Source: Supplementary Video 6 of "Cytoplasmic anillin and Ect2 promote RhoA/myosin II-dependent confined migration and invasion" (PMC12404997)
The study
The authors let cancer cells migrate through narrow collagen-coated microchannels and other confining environments, and test what anillin and Ect2, two proteins best known from cell division, do in cells migrating under confinement.

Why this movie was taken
It follows one human HT-1080 fibrosarcoma cell inside a confining PDMS channel (nominally 10 µm wide, 3 µm high, 200 µm long). The cell was held in extended G1/S phase by serum withdrawal followed by hydroxyurea. The same field is shown twice: top, GFP-anillin (green, labelled GFP-ANLN); bottom, NLS-mCherry (red), a fluorescent protein carrying a nuclear localisation signal, used to monitor whether the nuclear envelope is intact. Live confocal imaging; brightness was raised uniformly so that weak signal can be seen. The printed clock (hh:mm:ss) runs from 00:00:00 to 06:05:24, with frames about 108 s apart; some frames in the file are duplicates. Scale bar 10 µm. The channel entrance is not labelled.

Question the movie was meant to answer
How are GFP-anillin and NLS-mCherry distributed within the cell over time in the channel, and how do the two signals relate?

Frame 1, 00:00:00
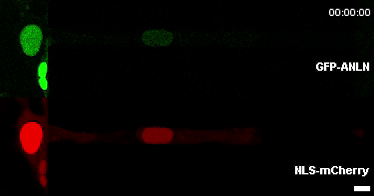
The confined fibrosarcoma cell is keeping most of its anillin inside the nucleus, as interphase cells normally do. Anillin is a scaffold that binds actin, myosin II, septins and RhoA regulators. In dividing cells it works with Ect2, a RhoA activator, to organise the contractile ring at the cortex. Import into the nucleus keeps it away from that cortex until mitosis, and the G1/S hold makes entry into mitosis an unlikely reason for its release.

The channel offers another possible route: its 3 µm ceiling should flatten the nucleus, and such compression can rupture the envelope in other migrating cells. NLS-mCherry would then spill into the cytoplasm and return as the envelope reseals and import resumes. The test is whether anillin escapes with it, and where it goes.

Here the nucleus spans the channel width and is about 20 µm long, and both proteins fill it with matching outlines. Weak NLS-mCherry fills a long protrusion on one side, while anillin there is barely detectable and shows no cortical enrichment. The envelope therefore looks largely intact, although one frame cannot exclude an earlier, repaired leak. Cells at the wider region beside the channel also hold anillin in their nuclei, at very different expression levels. One of their processes probably enters the channel behind this cell.

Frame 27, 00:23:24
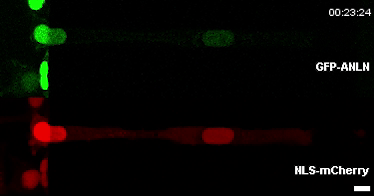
The lead cell keeps crawling with its envelope apparently intact. Its nucleus moves about 39 µm in 23 minutes, roughly 1.7 µm/min, at a fairly steady pace, and its leading edge advances by a similar distance. Anillin and NLS-mCherry still fill this flattened nucleus with matching outlines, so steady confinement alone has not visibly released anillin.

A second cell now provides a sharper test. Its nucleus first slides along the outer wall, stalls pressed against it, then swings back and pushes its front half into the channel over the last 9 minutes or so. This supports the earlier guess that the trailing process came from a neighbour: its broad front now reaches close to the lead cell's rear. Both markers look dimmer in the inserted half, probably because the low ceiling thins the nucleus there rather than because protein has escaped. No burst of either marker appears ahead of it, so its envelope seems to be holding as the nucleus deforms.

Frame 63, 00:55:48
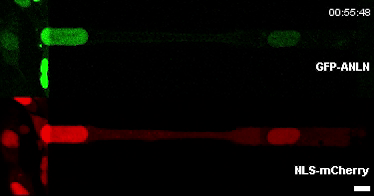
Both nuclei are still under confinement without visible rupture. The follower's nucleus slips in by about 9 µm in the first five minutes, stalls at the entrance for roughly 15, then creeps forward again. About 25 µm of it is now inside, with its rear end still outside. The step in brightness stays at the entrance as new nucleus passes it, favouring thinning under the low ceiling over loss of protein. NLS-mCherry stays more than four times brighter in this nucleus than in the cytoplasm, and anillin matches it, with no surge of either outside.

The lead nucleus advances about 41 µm, averaging 1.3 µm/min, but unevenly: it slows until about 00:36:00, then surges at over 2 µm/min. Its leading edge gains only about 24 µm and barely moves after 00:39:36, so the nucleus closes in on the front. Protrusion and nuclear transport are therefore not locked together; rear contraction may keep pushing the nucleus. During the surge, around 00:39:36, a gap of about 10 µm opens between the lead cell's short rear and the follower's front, because the lead body pulls away faster than the follower can extend; the follower's front then nearly closes it.

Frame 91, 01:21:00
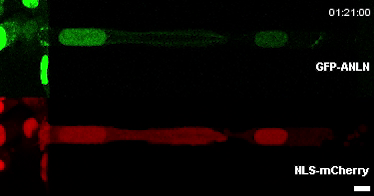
The follower's nuclear envelope has ruptured during its entry. At 01:06:36 and 01:08:24 NLS-mCherry dims by about 30% in its nucleus while rising by about 70% throughout its cytoplasm. Thinning under the ceiling cannot explain that cytoplasmic rise, nor can bleaching, since the lead nucleus stays bright. Some signal returns to the nucleus by 01:15:36, suggesting a start on resealing, but a second, smaller leak follows at 01:17:24 to 01:19:12.

Anillin escapes too, in steps with both leaks, but it does not simply spread: it strengthens along both lateral edges of the cell body, consistent with cortical binding, while most remains in the nucleus. Blebs erupt along the body and rear as the first leak appears, and the front retracts roughly 25 µm, suggesting stronger actomyosin contraction. Whether released anillin, perhaps with Ect2, drives this is a guess. The nucleus still moves fully inside, its rear about 7 µm past the entrance.

After 01:08:24, once the follower's front has pulled away from it, the lead cell reverses, its nucleus backing up about 8 µm as its front withdraws. An anillin streak already present near that front at 01:04:48 sharpens, without any NLS-mCherry leak, so cortical anillin need not require fresh rupture.

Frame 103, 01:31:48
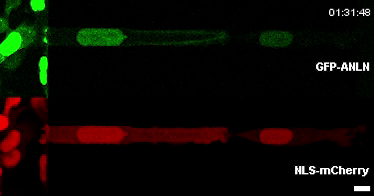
The follower cell is probably resealing its nuclear envelope and resuming import: by 01:31:48 NLS-mCherry is dimmer in its cytoplasm and stands out more clearly in the nucleus. Its anillin has not followed fully. Much is nuclear, but strands remain along both lateral edges and converge toward the front, consistent with cortical binding that slows its return. A small point at the nucleus's leading end contains both markers and may be a nuclear bulge, possibly near the rupture site, though pulling could also shape it. The nucleus advances about 11 µm while the front retreats slightly and recovers, so the nucleus is again catching up.

The lead cell ends its reversal. Its nucleus drifts slightly back until about 01:26:24, then moves forward roughly 5 µm, while its front re-extends about 15 µm. The anterior anillin streak fades over the same minutes and is gone by 01:30:00. This suggests a reversible cortical assembly linked to retraction, but does not show which change comes first.

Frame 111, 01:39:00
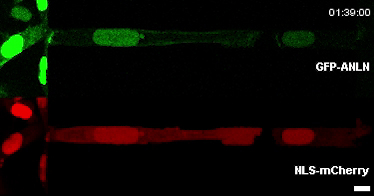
The follower's nuclear envelope may be starting to leak again, so the resealing inferred earlier seems short-lived. NLS-mCherry reaches its clearest nuclear contrast at 01:35:24, then loses part of it by 01:39:00 as the cytoplasm brightens slightly. The change is gradual and small, unlike the first rupture. The small point at the nucleus's leading end becomes a rounder bud, perhaps a nuclear herniation and possible leak site.

The cell does not retract: its front gains about 21 µm while the nucleus advances about 10 µm. Between them the body narrows away from the walls, and the anillin strands move inward with its edges, supporting cortical binding. The strands fade toward the advancing front but hold close to the nucleus, so anillin thins out where the cell is protruding.

The lead cell draws in its tapered tail, its rear edge moving roughly 25 µm and becoming blunt as its nucleus advances about 13 µm. A faint anillin crescent appears there at the end, with NLS-mCherry still nuclear. Cortical anillin now marks a retracting rear, as it earlier marked a withdrawing front, consistent with contractile cortex at either end.

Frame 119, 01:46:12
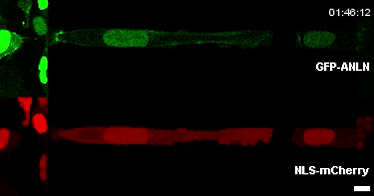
The follower cell is pulling its tail into the channel while its nuclear envelope leaks again. NLS-mCherry drops by about a tenth in the nucleus at 01:42:36, recovers a little at 01:44:24, and stays high throughout the cytoplasm. The rear narrows off the walls to a point just inside the entrance, and bright anillin foci move inward with the tip, again linking cortical anillin to a retracting end. Anillin remains largely nuclear, but its lateral strands ahead of the nucleus become clearer by 01:46:12. The bud at the nucleus's leading end is distinct to 01:44:24 and hard to tell from its surroundings at 01:46:12, which may mean it has lost contents rather than disappeared. Front and nucleus advance together, by about 6 to 7 µm.

The lead cell moves faster: its nucleus and rear both travel about 12 to 13 µm, and its anillin crescent persists behind an intact nucleus. Its front forms rounded lobes wider than the channel, about 195 µm from the entrance, so it is emerging at the far exit, perhaps by blebbing where the walls no longer restrain it.

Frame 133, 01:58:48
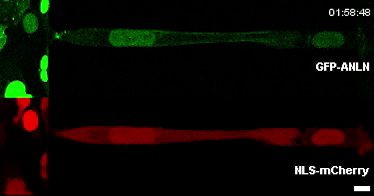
The follower cell is being stretched while its nuclear envelope briefly recovers and then leaks again. After a dip at 01:48:00, NLS-mCherry builds back up in the nucleus to about 01:55:12, consistent with resealing and renewed import, then falls by about a tenth at 01:58:48 as the cytoplasm brightens. Anillin does not follow the recovery: its nuclear level stays below that at 01:46:12.

The front gains about 17 µm while the nucleus creeps only about 4 µm and the tail tip stays near the entrance. The flanks lose their ragged, bleb-like outline by about 01:53:24, in the same minutes as the recovery, and the body ahead of the nucleus thins into a smooth neck. Anillin strands become straighter and clearer along that neck, consistent with cortical actin under tension, though thinning may also bring the two edges together. At the rear, scattered anillin foci merge into one bright point, probably a contracting tail still held by adhesion. The bud at the nucleus's leading end is distinct again from 01:48:00, so it had not collapsed.

The lead nucleus slows, advancing about 5.5 µm with its envelope intact and a faint rear anillin crescent. The follower's front now nearly touches that rear, while lobes persist at the exit.

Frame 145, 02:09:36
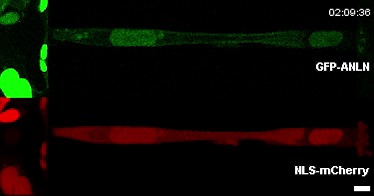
The two cells have nearly stalled, the follower now pressed up behind the lead cell. The follower's front gains only about 4 µm and closes the gap, while its nucleus moves about 1 µm. The lead nucleus halts and drifts back 1 to 2 µm, although its lobes still spread at the exit. Its rear anillin crescent can no longer be told apart where the cells meet.

The follower's envelope goes through another cycle even though its nucleus hardly moves. NLS-mCherry climbs in the nucleus and in the leading-end bud until 02:06:00, consistent with resealing and import, then drops in both at 02:07:48 while the cytoplasm brightens. New squeezing forward is therefore not needed for each leak; a weak envelope under steady compression may be enough. The bud is rounded and holds both markers, supporting a recurrent herniation.

The follower's tail broadens without moving inward as its bright anillin point breaks up, and a diffuse anillin patch appears between tail and nucleus from about 02:02:24. This suggests that the rear contractile focus is relaxing or redistributing rather than detaching the tail. Along the stretched neck the anillin strands persist, and a small side protrusion reaches toward the wall from about 02:07:48, perhaps a bleb or new adhesion.

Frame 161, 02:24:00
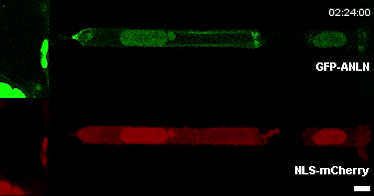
The follower cell now contracts from both ends, and cortical anillin strengthens at both. Its front withdraws about 29 µm, fastest between about 02:13:12 and 02:16:48, while the stretched neck fills back out to the walls with a ragged, bleb-like outline. Anillin gathers across the withdrawing front and along both flanks. NLS-mCherry is meanwhile rising in the nucleus, up to 02:18:36, so this withdrawal and its anillin cap form while the envelope is recovering, not at a new leak. They draw on anillin already outside the nucleus.

A new leak comes at 02:20:24, when NLS-mCherry falls by about an eighth in the nucleus and rises in the cytoplasm, and is partly repaired by 02:24:00. The tail holds as a thin tether until then, next shortening by roughly 14 µm before 02:24:00 and leaving an anillin cap and a fine retraction fibre. The nucleus advances about 3 µm in those same minutes, probably because tail adhesion was restraining it. A thin process then extends beyond the front with little anillin, perhaps a new protrusion.

The bud at the nucleus's leading end persists. The lead nucleus creeps forward about 2 µm, intact, as its rear is exposed again.

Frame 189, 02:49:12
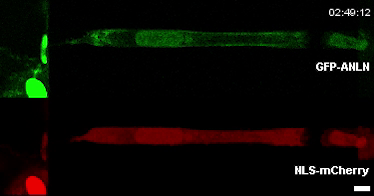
The follower cell switches from contraction back to protrusion. Its oblique anterior anillin band persists to about 02:31:12, then fades as a broad front advances roughly 30 µm overall, and the neck narrows again. The anillin-poor process was transient: it reaches toward the lead cell at 02:27:36 and is gone by 02:31:12. The nucleus gains about 5 µm by 02:29:24, stalls until 02:36:36, then advances about 7 µm. The tail stays anchored and thins into a tether, while its compact anillin cap spreads into a meshwork across the tapering rear, probably a redistributing cortex.

The follower's envelope keeps cycling. NLS-mCherry drops in the nucleus at 02:27:36, builds up to its best contrast since the first rupture by 02:38:24, falls by a fifth at 02:40:12, partly recovers, and falls again at 02:47:24 to 02:49:12. Sudden loss followed by minutes of slow return fits rupture, resealing and re-import. The leading-end bud fills and empties with the nucleus.

The lead nucleus is squeezing into the exit: from about 02:40:12 its leading end tapers, and by 02:49:12 it is elongated and bent, its rounded tip bright in both markers, probably because it is thicker beyond the ceiling. NLS-mCherry stays low in the cytoplasm behind it, so this envelope still holds.

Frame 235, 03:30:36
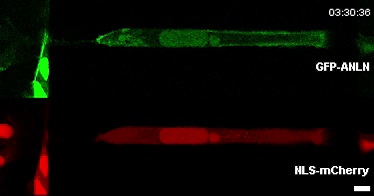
The lead cell's nuclear envelope ruptures as its nucleus squeezes out of the channel. The nucleus is dumbbell-shaped from about 02:52:48 and still bright at 02:56:24. At 02:58:12 NLS-mCherry falls in the part still inside the channel and brightens across the exit lobes, while anillin keeps its nuclear outline. By about 03:07:00 the nucleus is out, and NLS-mCherry concentrates in it again over the following 10 to 15 minutes, consistent with resealing and import. A brief anillin arc edges the exit lobe at 03:07:12.

The follower's envelope recovers slowly from 02:52:48 to a clear peak at 03:09:00, leaks at 03:10:48, recovers, leaks at 03:23:24, and is recovering again at 03:30:36. Anillin meanwhile sharpens along the flanks ahead of the nucleus, so cortical binding outlasts each repair. The leading-end bud is now round, about 6 µm across with a dark cleft behind it, yet it gains and loses NLS-mCherry with the nucleus, so the two probably remain connected.

The follower moves in steps: its nucleus advances about 15 µm, pausing around 03:01:48 to 03:09:00. Its front gains about 17 µm by 03:23:24, then withdraws roughly 4 µm as anillin gathers across it. A long tether holds the anillin-lined rear nearly still until a late inward shift of about 5 µm.

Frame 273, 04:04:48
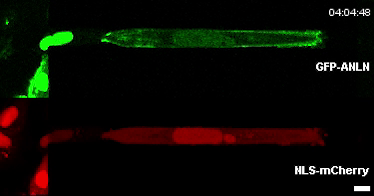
The follower's nuclear envelope leaks again and is slow to reseal, and this time its anillin hardly returns with NLS-mCherry. At 03:32:24 NLS-mCherry falls by a fifth in the nucleus and rises in the cytoplasm, and anillin drops with it. Contrast then stays at its lowest for about 15 minutes, much longer than after earlier leaks, before climbing from about 03:46:48 to a clear peak at 04:04:48, consistent with renewed import. Nuclear anillin keeps falling until about 03:50:00 and regains only a little. The cytoplasm and cortex gain more, so the nucleus is only weakly enriched while anillin lines the flanks, front and rear. Cortical binding may be slowing its return. The leading-end bud loses and regains NLS-mCherry with the nucleus.

The follower's front shifts by only a few µm as anillin gathers across it, while the nucleus advances about 9 µm. Its rear holds until about 03:46:48, then moves in by about 4 µm as the tether disappears.

A third cell slides its nucleus along the outer wall, then bends it into the entrance between 03:59:24 and 04:04:48. No clear NLS-mCherry burst accompanies this, though saturated anillin could hide a leak. The lead cell leaves view.

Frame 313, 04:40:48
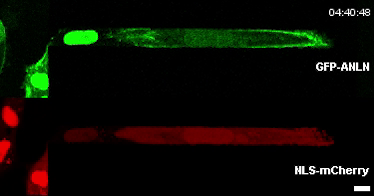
The third cell gets its whole nucleus under the ceiling without visible rupture. Its bent nucleus straightens and its rear clears the entrance by about 04:17:24, travelling about 15 µm overall and slowing once inside. Anillin stays strongly nuclear, with no cortical outline, and NLS-mCherry stays about three and a half times brighter in the nucleus than ahead of it. Entry therefore does not always breach the envelope, and undamaged confinement again leaves most anillin nuclear.

The follower's envelope is far less stable. NLS-mCherry drops suddenly at 04:08:24, 04:22:48 and 04:31:48, each time building back over several minutes, then drops again by 04:40:48. This last leak is informative: the leading-end bud empties at 04:39:00 while the nucleus is still bright, and the nucleus follows one frame later. The bud therefore probably breaks first, and the nucleus drains through it. Anillin stays mostly along the flanks and ends, so its cortical pool outlasts every repair.

The front stalls while anillin concentrates in a band across it, then advances about 7 µm after 04:33:36 as the band becomes oblique and stretched. The nucleus creeps about 7 µm; the rear moves in slightly further, its anillin tip spreading into strands, probably a remodelling cortex.

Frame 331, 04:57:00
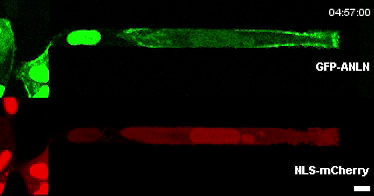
The follower is probably resealing its envelope again while its cortex stays loaded with anillin. NLS-mCherry contrast is low until about 04:46:12, then the nucleus brightens relative to the cytoplasm ahead of it and is distinct by 04:57:00, consistent with renewed import. The leading-end bud refills over the same minutes, and a smaller NLS-mCherry body lies just beyond it, perhaps a fragment of nuclear bleb. Anillin shows no comparable nuclear recovery.

The follower's front withdraws about 4 µm by 04:42:36, puts out a thin, anillin-poor process, then broadens and advances roughly 9 µm after 04:48:00. The body behind this front narrows and its anillin-lined edges move inward. Anillin still caps the advanced front at 04:57:00, so it does not mark only withdrawing ends. Nucleus and rear each move about 4 µm, so the cell travels as a unit.

The third cell's nucleus creeps about 2 µm with anillin still nuclear. A neighbour outside the channel also carries an anillin meshwork along its edge, so confinement is not essential for cortical anillin; high expression may contribute.

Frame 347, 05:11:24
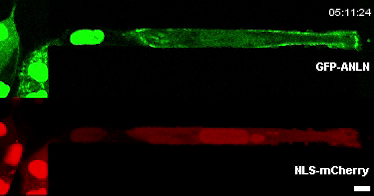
The follower keeps protruding through another probable brief breach of its nuclear envelope. NLS-mCherry stays nuclear until 05:04:12, then the nucleus and leading-end bud lose most of their contrast with the cytoplasm at 05:06:00 and 05:07:48. Both stand out again by 05:11:24, suggesting that resealing and re-import took only minutes. Anillin again fails to follow: it is barely enriched in this nucleus and remains along the flanks, front and rear.

The front gains about 12 µm, fastest between 05:00:36 and 05:04:12, and does not retract when the leak appears. Its anillin cap weakens during that fast phase and sharpens again as the advance slows, suggesting that anillin is rebuilt at the cortex as protrusion slackens. The nucleus follows by about 6 µm and the rear by about 4 µm, so the body is stretching.

The third cell's nucleus creeps about 2 µm, with anillin still nuclear. In the neighbour outside, the anillin-lined edge breaks into scattered foci, probably as its cortex remodels.

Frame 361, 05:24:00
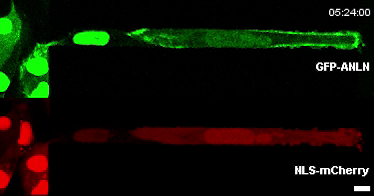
The follower's nucleus is regaining some anillin, so the failure of anillin to follow NLS-mCherry was not permanent. From about 05:16:48 a faint anillin outline of nucleus and leading-end bud emerges while NLS-mCherry builds up in both, consistent with delayed re-import. Yet the cortical pool also sharpens: by 05:22:12 anillin lines the front and both anterior flanks almost continuously. At 05:24:00 NLS-mCherry falls suddenly, by about 14% in the nucleus and 18% in the bud, as the cytoplasm brightens. This matches the start of the earlier leaks, so the envelope has probably opened again, although nuclear anillin barely changes.

The front stalls, making only small, transient outgrowths, while the nucleus gains about 3 to 4 µm and closes in. Small irregularities along the anterior flanks may be blebs, suggesting that the anillin-lined cortex is tensing against further protrusion.

The third cell's nucleus creeps 2 to 3 µm, still anillin-rich. Outside, the neighbour's anillin foci disperse. Another cell's nucleus, with NLS-mCherry but no evident anillin, travels about 15 µm and bends without visible leakage.

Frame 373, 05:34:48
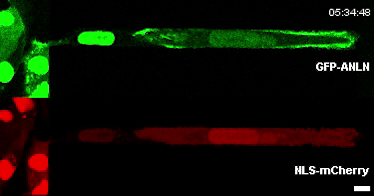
The follower switches to contracting while its envelope recovers from the leak at 05:24:00. NLS-mCherry builds back up in nucleus and bud until 05:33:00, consistent with resealing and import. At 05:34:48 the bud suddenly dims almost to the level of the cytoplasm while the nucleus stays bright, as it did one frame before the nucleus emptied at 04:40:48. A breach at the bud is the likely reading, with the nucleus not yet drained. Weak nuclear anillin persists beside the cortical pool, showing that partial re-import has not emptied the cortex.

The front withdraws about 3 to 4 µm, mostly by 05:29:24, and then holds, while nucleus and rear still move forward by about 2 to 3 µm. The body therefore shortens between its anillin-lined ends. A small, anillin-poor lobe pushes past the front at 05:27:36 and is lost by 05:29:24. Anillin stays strong across the front and both anterior flanks, slightly inside a ragged NLS-mCherry outline, which suggests blebs pushing out beyond a tense cortex.

The third cell's nucleus creeps about 3 µm, still anillin-rich. Outside, the anillin-poor nucleus travels about 20 µm past the entrance without entering, trailing small NLS-mCherry bodies, perhaps nuclear fragments.

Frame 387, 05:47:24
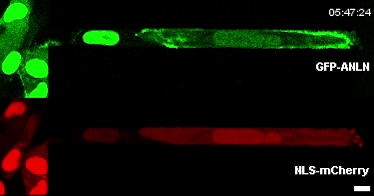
The breach that began in the bud now drains the follower's nucleus: at 05:36:36 NLS-mCherry falls by nearly a fifth there and rises in the cytoplasm, one frame after the bud had dimmed. This repeats the order seen at 04:39:00 to 04:40:48 and supports the bud as the weak point of the envelope. Contrast then returns steadily to a peak at 05:45:36, with a dark cleft between bud and nucleus, and dips slightly at 05:47:24. Weak anillin still outlines nucleus and bud, so only part of it escapes.

The front tries, and fails, to protrude. Ragged, anillin-poor lobes repeatedly push past it. Its anillin cap advances about 3 µm by 05:38:24, then withdraws about 6 µm by 05:42:00 and wavers. Anillin stays strong and by 05:47:24 forms a narrowed loop inside the wider NLS-mCherry outline, suggesting that blebs escape a contracting cortex without carrying it forward. Nucleus and rear still gain about 3 and 2 µm, so the body keeps shortening.

The third cell's nucleus creeps about 3 µm, anillin-rich. Outside, the anillin-poor nucleus leaves view, while a neighbour's anillin-lined process persists just inside the entrance and its other foci disperse.

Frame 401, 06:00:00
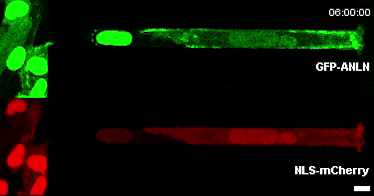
The follower's front now breaks out at the exit. Its anillin cap gains little until 05:52:48, then advances to about 6 to 7 µm overall as lobes flare past both wall lines, as the lead cell's front did here. These lobes begin anillin-poor and carry only weak anillin by 06:00:00, consistent with protrusion into free space before a cortex is rebuilt. The anterior flanks dim and become patchier, suggesting that the contracting loop relaxes or redistributes.

The breakout coincides with another leak. NLS-mCherry falls in nucleus and bud at 05:52:48 and further at 05:54:36, then builds back up by 06:00:00. Because many leaks earlier in this cell produced no such protrusion, reaching free space is the simpler explanation for the breakout. The nucleus advances about 8 µm, its best recent pace. The rear peels off one wall, that corner moving in about 12 µm, while an anillin-lined strand still holds the opposite wall.

The third cell speeds up, its nucleus moving about 8 µm. Anillin foci gather into an arc close behind it, probably a retracting rear cortex, without evident NLS-mCherry release.

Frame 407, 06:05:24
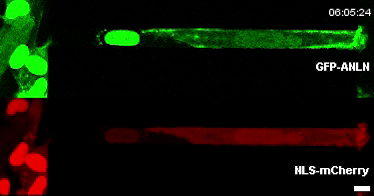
The follower's nuclear envelope leaks once more as the cell emerges at the exit. NLS-mCherry holds nucleus and bud distinct through 06:01:48, then falls by a fifth in both by 06:03:36 and has not regained it at 06:05:24. Anillin's weak nuclear outline blurs with it, while anillin strengthens along the anterior flanks and across the emerging front by 06:05:24. Released protein may feed this cortical rebuilding, but the leak comes after the front broke out, so it did not start that protrusion.

The follower's nucleus gains about 4 µm and its free rear corner about 5 µm, while the anillin-lined strand still holds the opposite wall. The third cell's nucleus travels about 5 µm, anillin-rich, trailed by foci of a probable retracting cortex.

Overall, most anillin stays nuclear while envelopes hold, and the follower, after roughly twenty leaks, carries a large cortical pool. That pool outlasts individual leaks, reorganises as the ends retract or re-extend, and returns to the nucleus more slowly than NLS-mCherry. Release alone does not account for it: total anillin signal in this cell has about tripled since the first rupture, so new protein probably adds to the pool.

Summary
In interphase, import holds most anillin in the nucleus; envelope rupture lets it reach the cortex, where it binds and can reorganise with contractile actomyosin. Three cells used the channel in turn. The lead cell, inside at 00:00:00, kept both proteins nuclear along the whole channel, reversed briefly after 01:08:24, then leaked NLS-mCherry at 02:58:12 while squeezing through the exit, and recovered outside. The follower entered from about 00:20 and first ruptured at 01:06:36: NLS-mCherry flooded its cytoplasm, anillin lined its flanks, and the cell blebbed and retracted. Roughly twenty leaks followed, typically about 13 minutes apart, each a sudden loss of nuclear NLS-mCherry and then minutes of return (for example 02:40:12, 03:10:48, 05:06:00, 06:03:36). Its cortical anillin outlasted these cycles, reorganising as the front withdrew (02:13 to 02:24), re-extended (by 02:49:12) and finally emerged (after 05:52:48). The third cell entered between about 03:59 and 04:17 without visible rupture, its anillin still strongly nuclear at 06:05:24.

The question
Largely answered for this cell. While envelopes hold, both markers share the nucleus (lead cell, 00:00:00; follower to 01:04:48). When the follower leaks, both appear outside, but NLS-mCherry spreads diffusely whereas anillin concentrates along flanks, front and rear (01:08:24, 02:24:00, 06:05:24). They are linked at each leak: anillin typically rises by about a fifth in the cytoplasm and slightly along the flanks as NLS-mCherry escapes, with a loss of about 3% from the nucleus. They separate during repair: NLS-mCherry returns within minutes, while anillin stays out and accumulates. Nuclear anillin in the follower halves by about 03:45 and then partly recovers, while its cortical signal keeps climbing. Total anillin signal in this cell roughly triples after the first rupture, and the intact lead nucleus also brightens in anillin while its NLS-mCherry stays steady. Leaks therefore cannot be the only source; new protein probably adds to the cortex. About 108 s sampling and no direct envelope marker leave open how much cortical anillin came from the nucleus, and whether it drives contraction: the strongest front withdrawal (02:13 to 02:18) came while the envelope was recovering.

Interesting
First, a bud at the follower's leading nuclear end seems to be where the envelope breaks. It fills and empties with the nucleus for hours, and twice (04:39:00 and 05:34:48) it empties one frame before the nucleus does. In other cells nuclear blebs are persistent sites of repeated rupture, and in HT-1080 they last about 13 hours (PMC13761373). Fairly sure. Test: image the bud every few seconds with lamin B1, BAF and cGAS markers, and photobleach it to measure exchange.

Second, the follower's nucleus is about 29 µm long in the channel, against 19 to 21 µm for the two cells that stayed intact inside it. Larger nuclei may rupture more readily under the ceiling, while the lead nucleus ruptured only at the exit. The lengths are clear; the link, from three cells, is weak. Test: measure nuclear volume before entry and score rupture across many cells.

Third, anillin marked the lead cell's withdrawing front (around 01:05 to 01:28) and retracting rear (01:39:00) while its NLS-mCherry stayed steadily nuclear, and it edged cells outside the channel. A small cytoplasmic pool probably suffices, though overexpression could contribute. Fairly sure. Test: tag endogenous anillin, photoactivate the nuclear pool, and inhibit RhoA or myosin II.

